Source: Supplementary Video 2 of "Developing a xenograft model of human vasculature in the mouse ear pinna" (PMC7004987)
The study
The authors culture pieces of human subcutaneous fat in Matrigel, implant them in the ear pinna of immunodeficient NSG mice, and image the living, anaesthetised mice by multiphoton microscopy.

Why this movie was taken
It is part of the intravital imaging of human red blood cells infected with Plasmodium falciparum (strain ItG, ICAM-1/CD36-binding, purified as trophozoites). Mice were pre-treated with TNFα, unlabelled uninfected red blood cells and a fluorescent anti-human CD31 antibody (AF647) that marks human blood vessels. Infected cells labelled with the intracellular dye CMTPX were then injected into the tail vein. The frames are not labelled by channel: red is probably CMTPX, but whether the diffuse red of the vessel is the CD31 label is unsure; what the faint blue shows is not stated. Single panel, 150 frames, about 1 s apart; the printed clock runs from 0 to about 2 min 25 s. Scale bar 20 µm. The time since injection and the flow direction are not given.

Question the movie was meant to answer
How do labelled infected red blood cells behave over time within a vessel of the graft?

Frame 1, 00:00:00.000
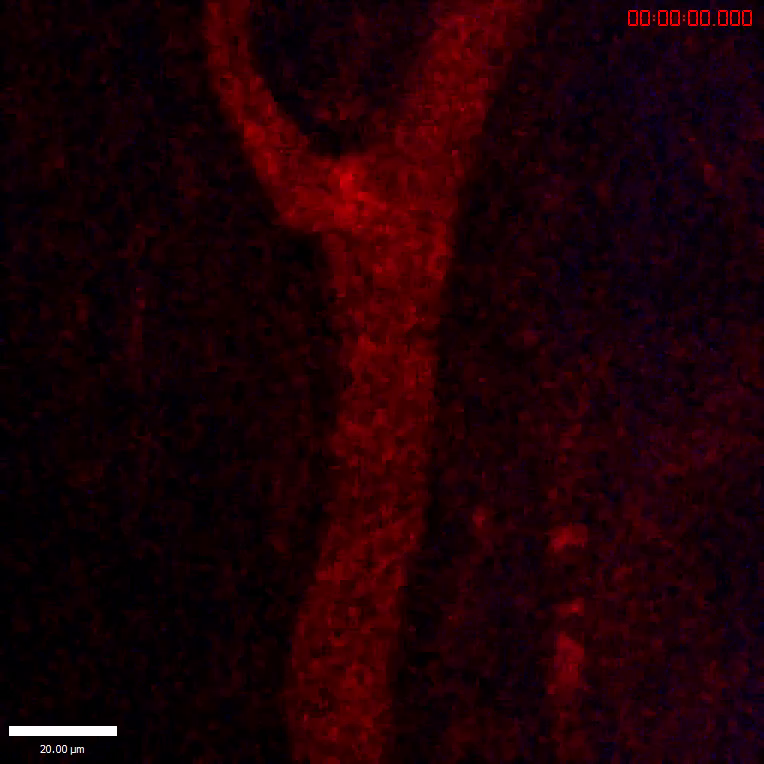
A human fat graft in the mouse ear carries blood through human microvessels, probably joined to the mouse circulation. Trophozoite-infected red cells are known to display the parasite protein PfEMP1 on surface knobs. In the ItG strain it binds ICAM-1 and CD36 on endothelium, and TNFα pre-treatment should raise ICAM-1. Bound cells escape clearance by the spleen, while their stiffness can also hold them in narrow capillaries. The movie probes whether labelled infected cells stream past, roll, or stop in these vessels.

At this moment two branches, about 9 and 15 µm wide, join a trunk of roughly 18 µm, the calibre of a small venule or arteriole; without a flow direction, they could be feeding it or draining it. The trunk is filled fairly evenly, with no brighter rim, which suggests signal in the blood more than CD31 on the wall, although a grazing section of wall could look similar. No single infected cell stands out in it. Alongside, several cell-sized bright patches with gaps between them lie along a narrow line about 6 µm wide, probably CMTPX-labelled infected cells in single file in a capillary. One frame cannot show whether they are moving, lodged or adherent, nor whether this vessel is human.

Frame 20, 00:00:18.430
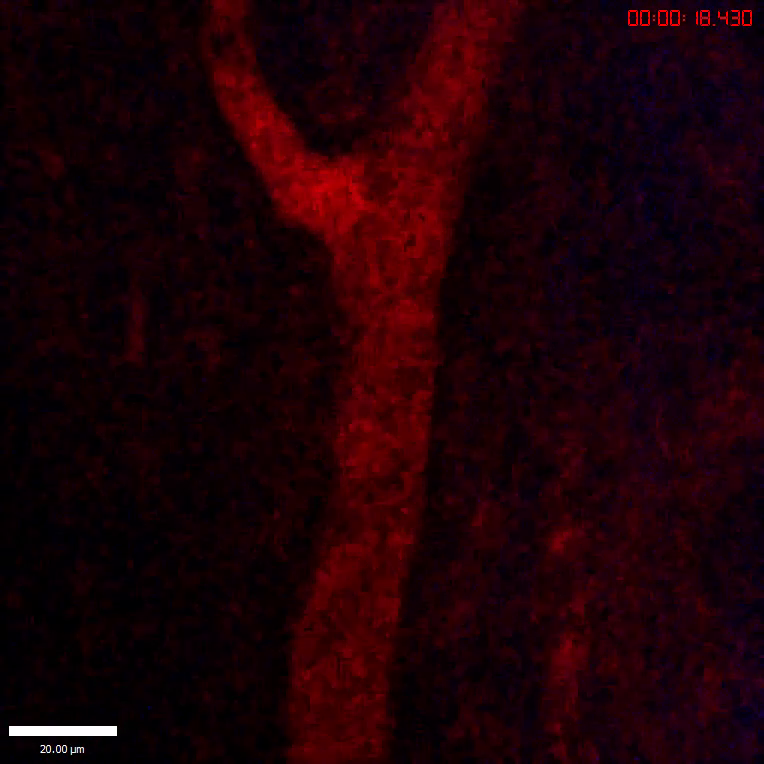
The cell-sized bodies in the side capillary are being held in place. The upper and lower ones keep their positions for 18 seconds, when even slow capillary flow, typically hundreds of micrometres per second, would clear this field within about a second. If they are infected cells, they are probably either bound through PfEMP1 or wedged because they are stiff; standing still does not separate the two, and fixed labelled wall is also possible. The fainter body between them is almost lost by the end, but its neighbours dim too while a thin structure on the far side of the trunk sharpens, so a small focus shift is likelier than release.

The trunk stays evenly filled, with no cell that can be followed. Fast-moving blood would look like this at one image per second, but so would uniform wall label. The mouth of the narrower branch stays brighter without a bright lane running into the trunk, so it gives no flow direction; overlapping wall or label-rich, slow blood could explain it.

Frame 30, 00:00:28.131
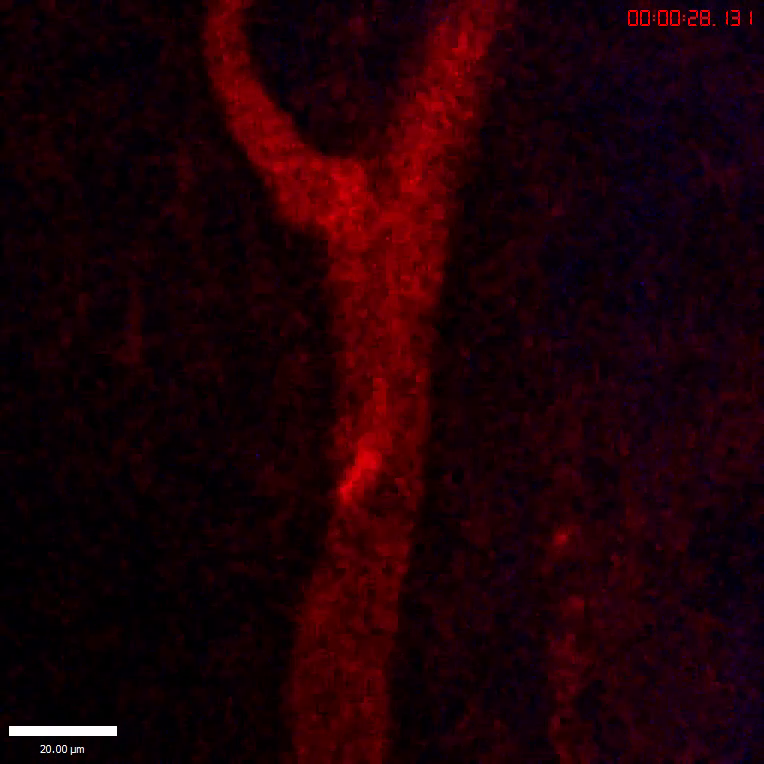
A strongly labelled body, probably a CMTPX-loaded infected cell, is now in the trunk, the first there to stand out from the diffuse signal. It was absent one second earlier, so it arrived abruptly, carried in by blood. Fainter labelled material came with it: the far end of the wider branch brightened a second before, and now that whole branch is brighter, with a faint trail leading into the trunk. That order suggests label entering from the wider branch, the first hint of flow direction.

The body lies obliquely against one wall, about 11-13 by 3-4 µm, with a fainter tail pointing toward the junction. A trophozoite-infected red cell is usually only 7 to 8 µm across and stiff, so the length suggests a cell smeared by motion during the scan, two cells in a row, or one stretched by shear while tethered. Contact with the wall would allow PfEMP1 to bind ICAM-1 or CD36, but one frame does not show arrest.

In the side capillary, the upper body has held its place for 28 seconds. A faint patch is visible again between it and the fading lower one, which favours focus change over release.

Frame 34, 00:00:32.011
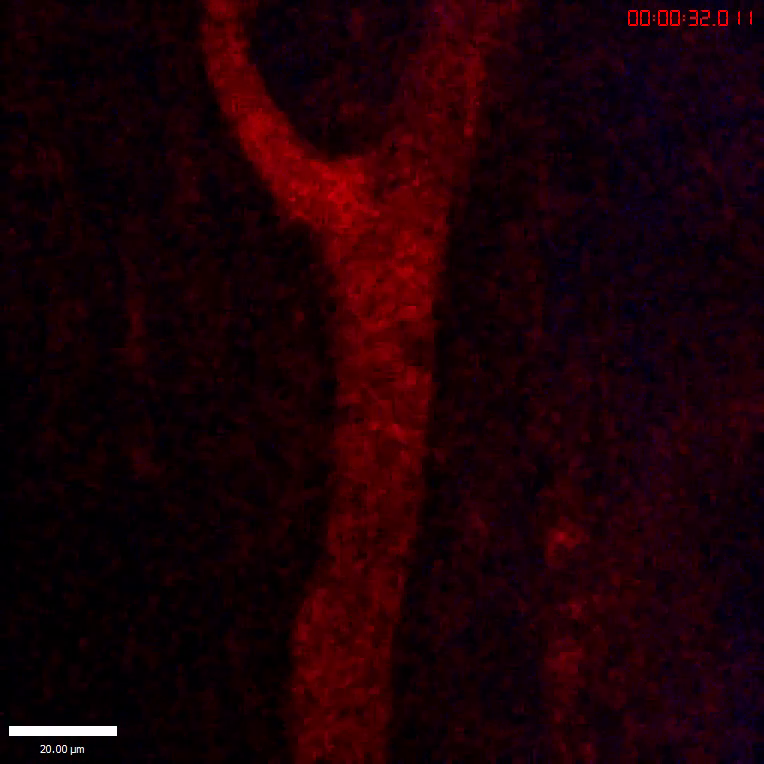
The infected cell that appeared in the trunk did not stay. It was gone from the whole field within one second, and no comparably bright body followed it over the next three. A firmly bound cell would still be there, and so would one rolling on CD36, which in flow chambers moves at only about 0.1-1.3 µm/s (PMC7066226). This favours a cell carried in free flow at 50 µm/s or more, the least needed to reach the nearer end of the field, although leaving the focal plane remains possible. Its long, oblique shape was therefore more likely motion smear than tethering. With one clear sighting, the hint of flow from the wider branch stays tentative.

In the side capillary, the upper body blurs and then returns at the same place, so it is still held after 32 seconds. The wider branch dims back within the same second in which the cell leaves, as expected if labelled material had been passing through it; a slight shift in depth may add to the loss.

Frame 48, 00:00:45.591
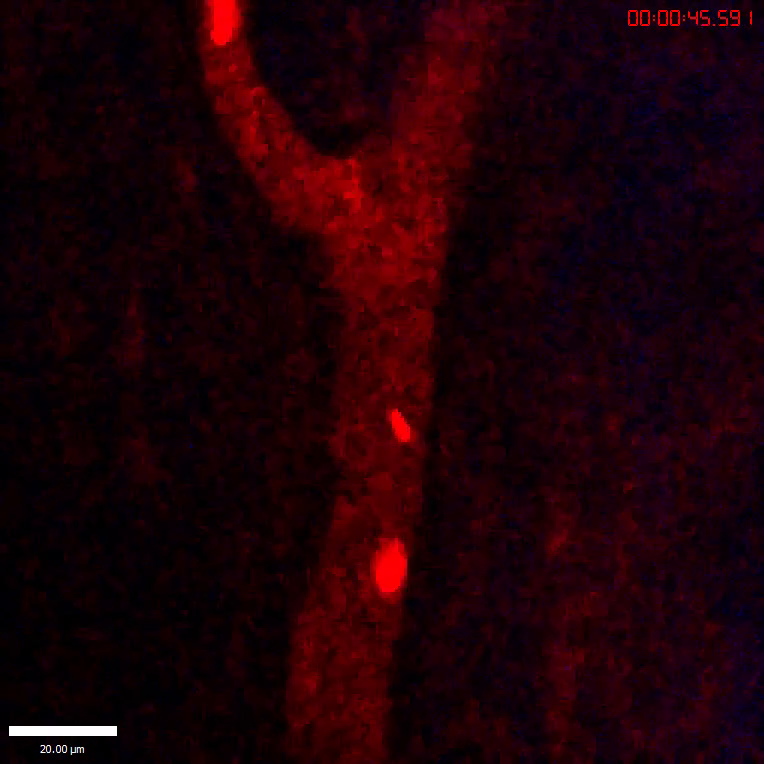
One labelled body, probably an infected red cell, has now stopped in the trunk. It appeared near one wall between 39.8 and 40.7 s and has kept its place to within about 1-2 µm for roughly 5 seconds, only tilting slightly. It measures about 7 by 3 µm, so it is too small to wedge in an 18 µm vessel; adhesion, perhaps PfEMP1 binding ICAM-1 or CD36, is the likelier hold. The tilt would fit a tethered cell rocking in flow. The receptor is not shown.

Stalled blood is less likely. At 34.9 s another labelled body was seen for one image at the end of the trunk away from the junction, while the wider branch briefly brightened again. Two larger bodies have now just arrived, one about 27 µm along the trunk and one in the narrower branch. The trunk one, about 10 by 6 µm, could be a small clump, a motion-smeared cell or a leukocyte carrying dye. Whether either has stopped is unknown.

The side-capillary bodies are far dimmer than these, which weakens my earlier reading of them as infected cells; deeper cells or labelled wall remain possible.

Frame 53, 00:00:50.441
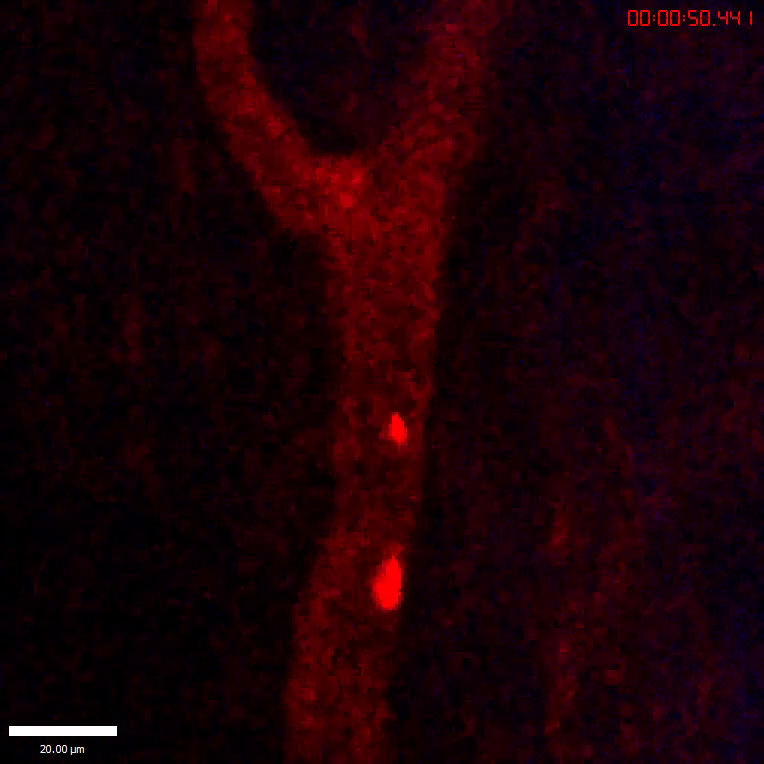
Two labelled bodies, probably infected cells, are now stopped along the same side of the trunk while blood probably still moves past them. The smaller has held for about 10 seconds. The larger slid roughly 2.5 µm away from the junction within one second, then stayed within about 1 µm for the next four. That slip and stop fits adhesive bonds taking hold under shear. PfEMP1 binding to ICAM-1 or CD36 is a plausible hold, though unseen. Being still, the larger body, about 10 by 5 µm, is no longer explained by motion smear; a small clump or leukocyte remains possible.

The body in the narrower branch did not stop. Within a second it, or a similar one, was at the junction about 40 µm away, and a second later none was visible. If it is one cell, it travelled at roughly 40 µm/s toward the trunk. With the slip, this supports flow from the branches into the trunk: the narrower branch feeds it, as in a venular confluence. Infected cells are known to sequester in venules. The passage also weakens stalled blood as the explanation.

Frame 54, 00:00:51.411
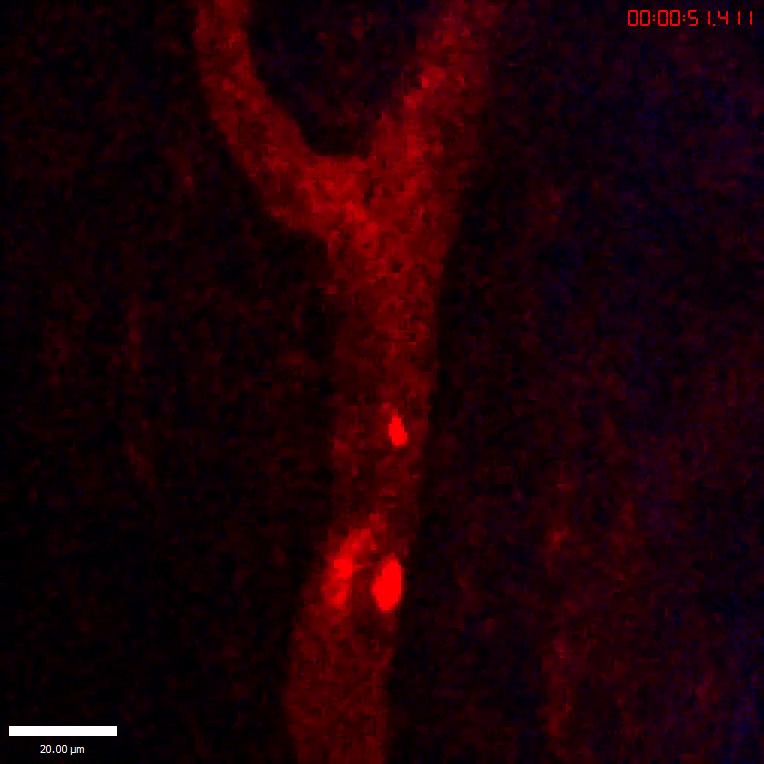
The trunk remains open to traffic beside its arrested cells. Within one second new labelled material has appeared next to the larger held body, on the opposite side of the lumen, while both held bodies keep their places to within about 1 µm. The smaller has now held for about 11 seconds and the larger for about 5.

The newcomer is dimmer, patchy and about 15-18 µm long, lying obliquely along the vessel. That is too long for one infected red cell at rest. It is probably one or more labelled cells smeared by motion during the scan, or a loose group partly out of focus; a dye-carrying leukocyte is also possible. Its sudden arrival further weakens stalled blood and supports adhesion as what holds the other two, though the bonds are unseen. One sighting cannot show whether it is passing or stopping, or whether the larger held body, by narrowing the lumen, has slowed it. Patches of the wider branch brighten in the same image, as they did with both earlier passers, so this branch probably carries labelled material too; that alone gives no direction.

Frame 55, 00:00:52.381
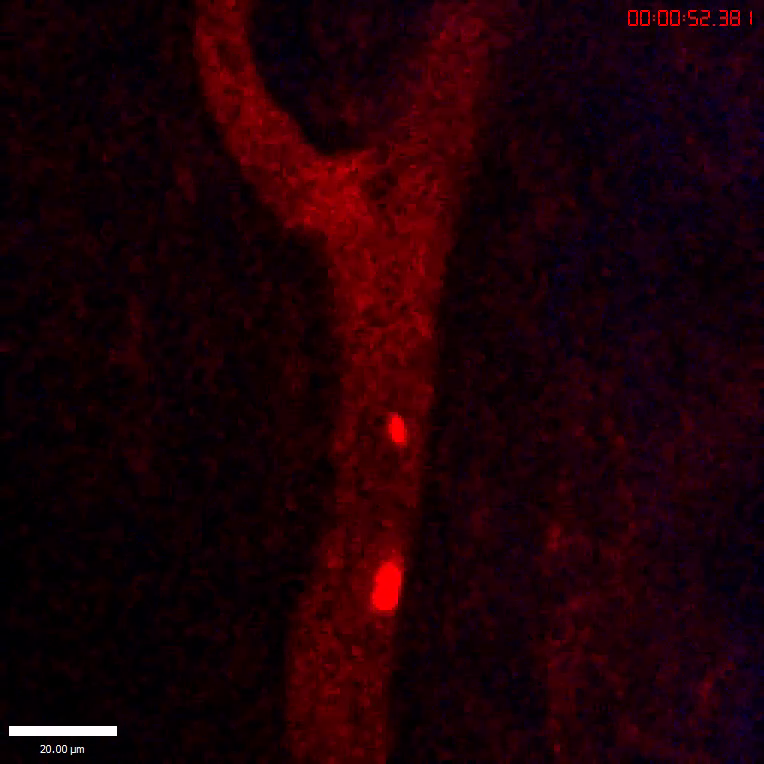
The labelled material beside the larger held body was passing through, not stopping: it is gone within one second, while both held cells stay within about 1 µm of their places. The smaller has now resisted the flow for about 12 seconds and the larger for about 6. To clear the field at its nearer end, away from the junction, the newcomer must have moved at roughly 40 µm/s or more. A focus shift could also hide it, but the held bodies stay sharp. The larger body therefore narrows the lumen without blocking it.

The contrast between transit and arrest in the same stretch of vessel fits selective adhesion, perhaps PfEMP1 on ICAM-1 or CD36, better than stalled blood. The passing material probably made too little wall contact, or bound too weakly, to stop; it may also not have been infected cells. The larger body now shows a slight notch, which hints at two cells stuck together, but this is barely resolved. Flow direction remains tentative.

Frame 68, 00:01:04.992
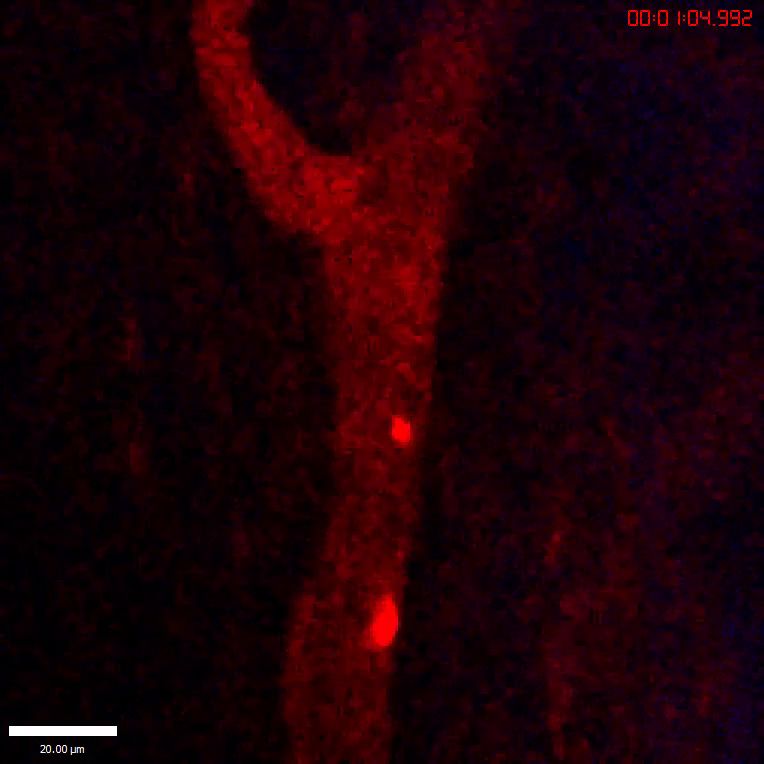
The larger attached body is giving way in steps under the flow, while the smaller one holds firm. At 55.3 s another labelled body, about 12 µm long, lay just beside it on the luminal side and was gone a second later; in that same second the larger body slipped about 3 µm along the wall, away from the junction. A brief push, extra drag or a pulse of flow could have broken bonds, though one coincidence cannot prove it, and an earlier passer moved nothing. It then slid a further 3-4 µm, slowing to about 1 µm over the last four seconds. The smaller cell, now held for about 25 seconds, shifted less than 1 µm, so tissue drift cannot explain the slip. Its outline has shortened from about 7 to 5 µm since it stopped, perhaps by turning or settling on the wall.

Stop-and-go motion, averaging about 0.5 µm/s, is far slower than passing cells and within the range for infected cells rolling on CD36 in flow chambers (PMC7066226). Bonds breaking and re-forming would explain it, with PfEMP1 on ICAM-1 or CD36 plausible. Around the slip the body tapered toward the junction, as if still tethered upstream, which strengthens flow away from the junction. Rolling and sliding cannot be separated. The slow phase could suit a crawling leukocyte, but the slip is too fast for crawling.

Calling this body arrested was too strong; slow, intermittent slipping describes it better.

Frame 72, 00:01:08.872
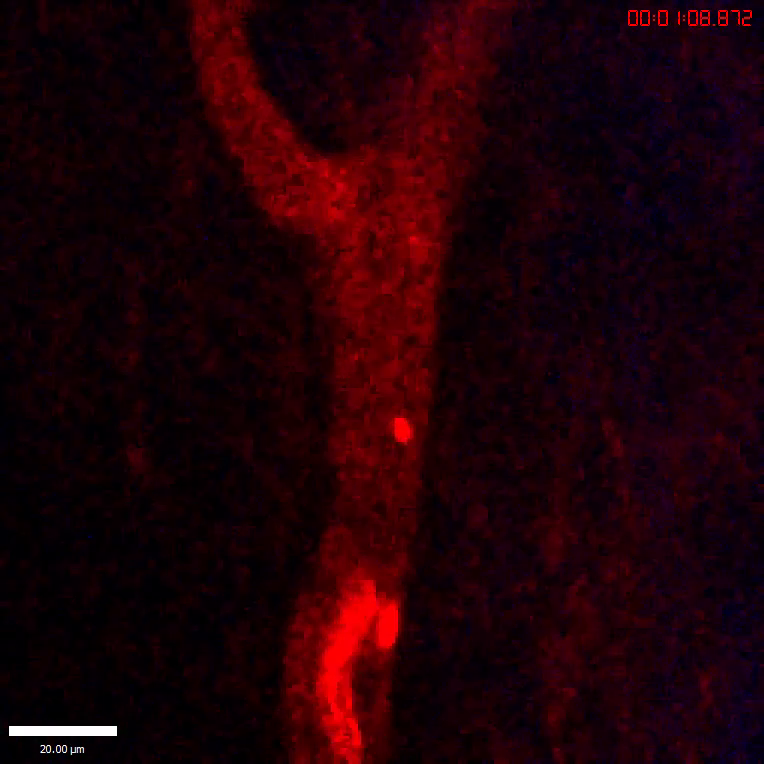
The larger attached body has regained its grip: over these four seconds it moves less than 1 µm along the wall, so its slow slide has paused. The smaller cell also holds, now for about 29 seconds. New or re-formed bonds would explain this, perhaps PfEMP1 with ICAM-1 or CD36, though none is shown.

Beside the larger body, strongly labelled material appeared within the last second. It forms a curved band about 6 µm wide and at least 34 µm long, running from that body out of the field, far too long for one infected red cell. It may be a fast cell drawn out during the scan, its curve perhaps tracing flow around the obstacle, or a train or clump of cells. A dye-carrying leukocyte would also have to be smeared by motion. The smaller passing band seen near this body earlier favours transit, but cells piling up at the narrowing remain possible. One sighting cannot decide, nor does it settle flow direction.

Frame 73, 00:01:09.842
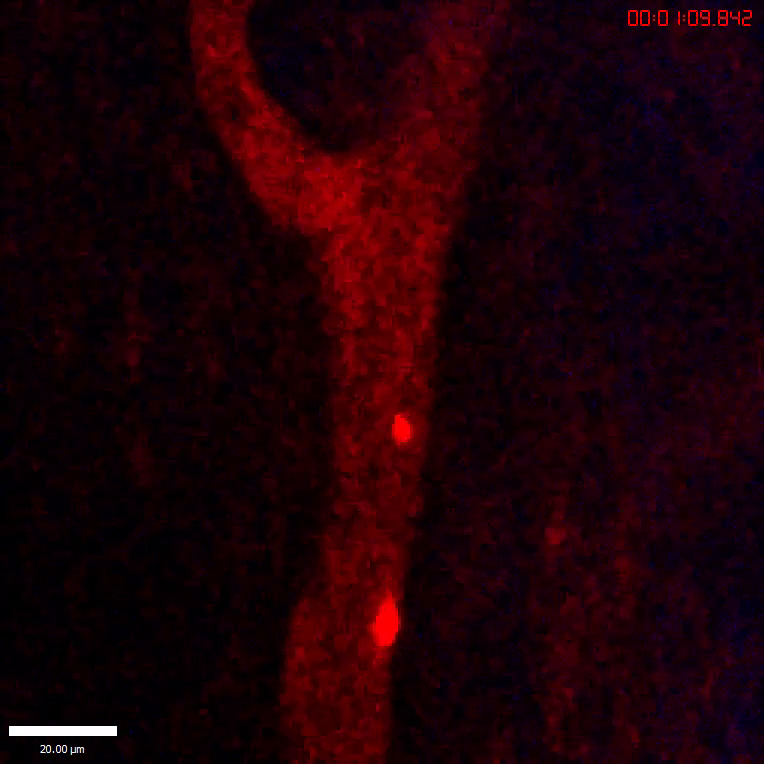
The curved band of labelled material was in transit, and neither of the attached cells went with it. The band is gone within one second, leaving the lumen beside the larger body evenly filled, so my suggestion that cells were piling up there now looks unlikely. To leave by the nearer end of the field, away from the junction, its trailing end had to move at roughly 35 µm/s or more. One fast cell smeared by the scan, or a loose train of cells, remains possible.

Both held bodies stay within about 1 µm of their places, the smaller now for about 30 seconds. The passing material therefore did not visibly dislodge them or add a cell to them. Adhesion strong enough to resist such traffic fits, plausibly PfEMP1 on ICAM-1 or CD36, though no receptor is shown. The larger body now tapers toward the junction, as it did around its earlier slip. This could be an upstream tether under load, weakly supporting flow away from the junction, but slight tilting would look similar.

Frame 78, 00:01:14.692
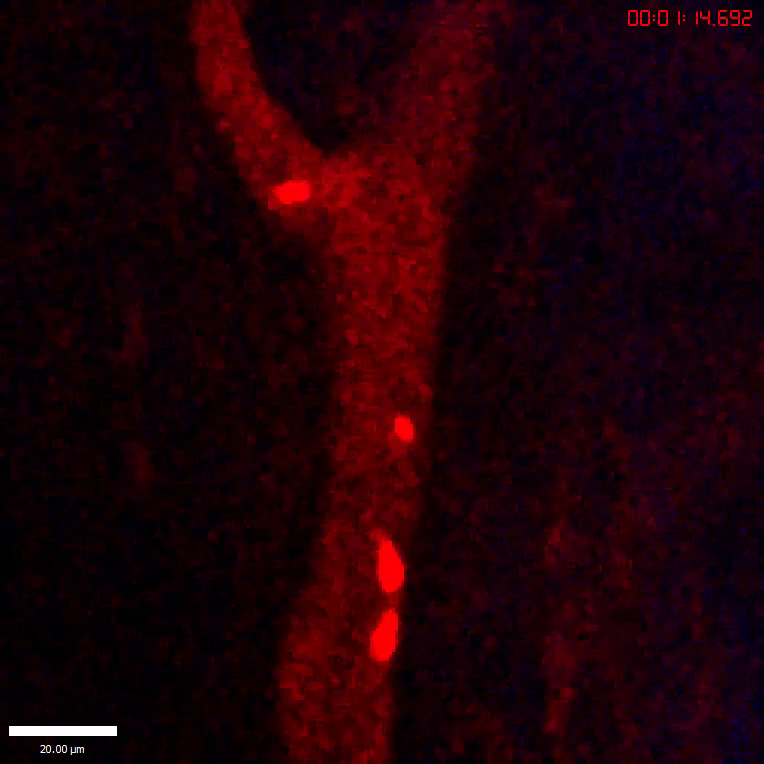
A third labelled body, probably one infected cell or more, has been captured just on the junction side of the larger one, so cells are now collecting on this wall. It arrived between 10.8 and 11.8 s past the minute and has kept its place to within about 1 µm for three seconds. The larger body kept nearly its size, so this is not a piece of it. The newcomer lies about 25 µm from the smaller cell, close to where the larger body first stopped. That hints at an adhesive patch of endothelium, perhaps rich in ICAM-1 or CD36, though capture against the larger body is also possible. Its taper toward the junction again suggests a tether upstream.

The larger body's grip was brief: it slipped about 1 µm away from the junction before the newcomer appeared, held beside it, then moved nearly 2 µm more in the last second, opening a gap. The smaller cell has held for about 35 seconds. Another labelled cell is now at the narrower branch's mouth, passing or stopping.

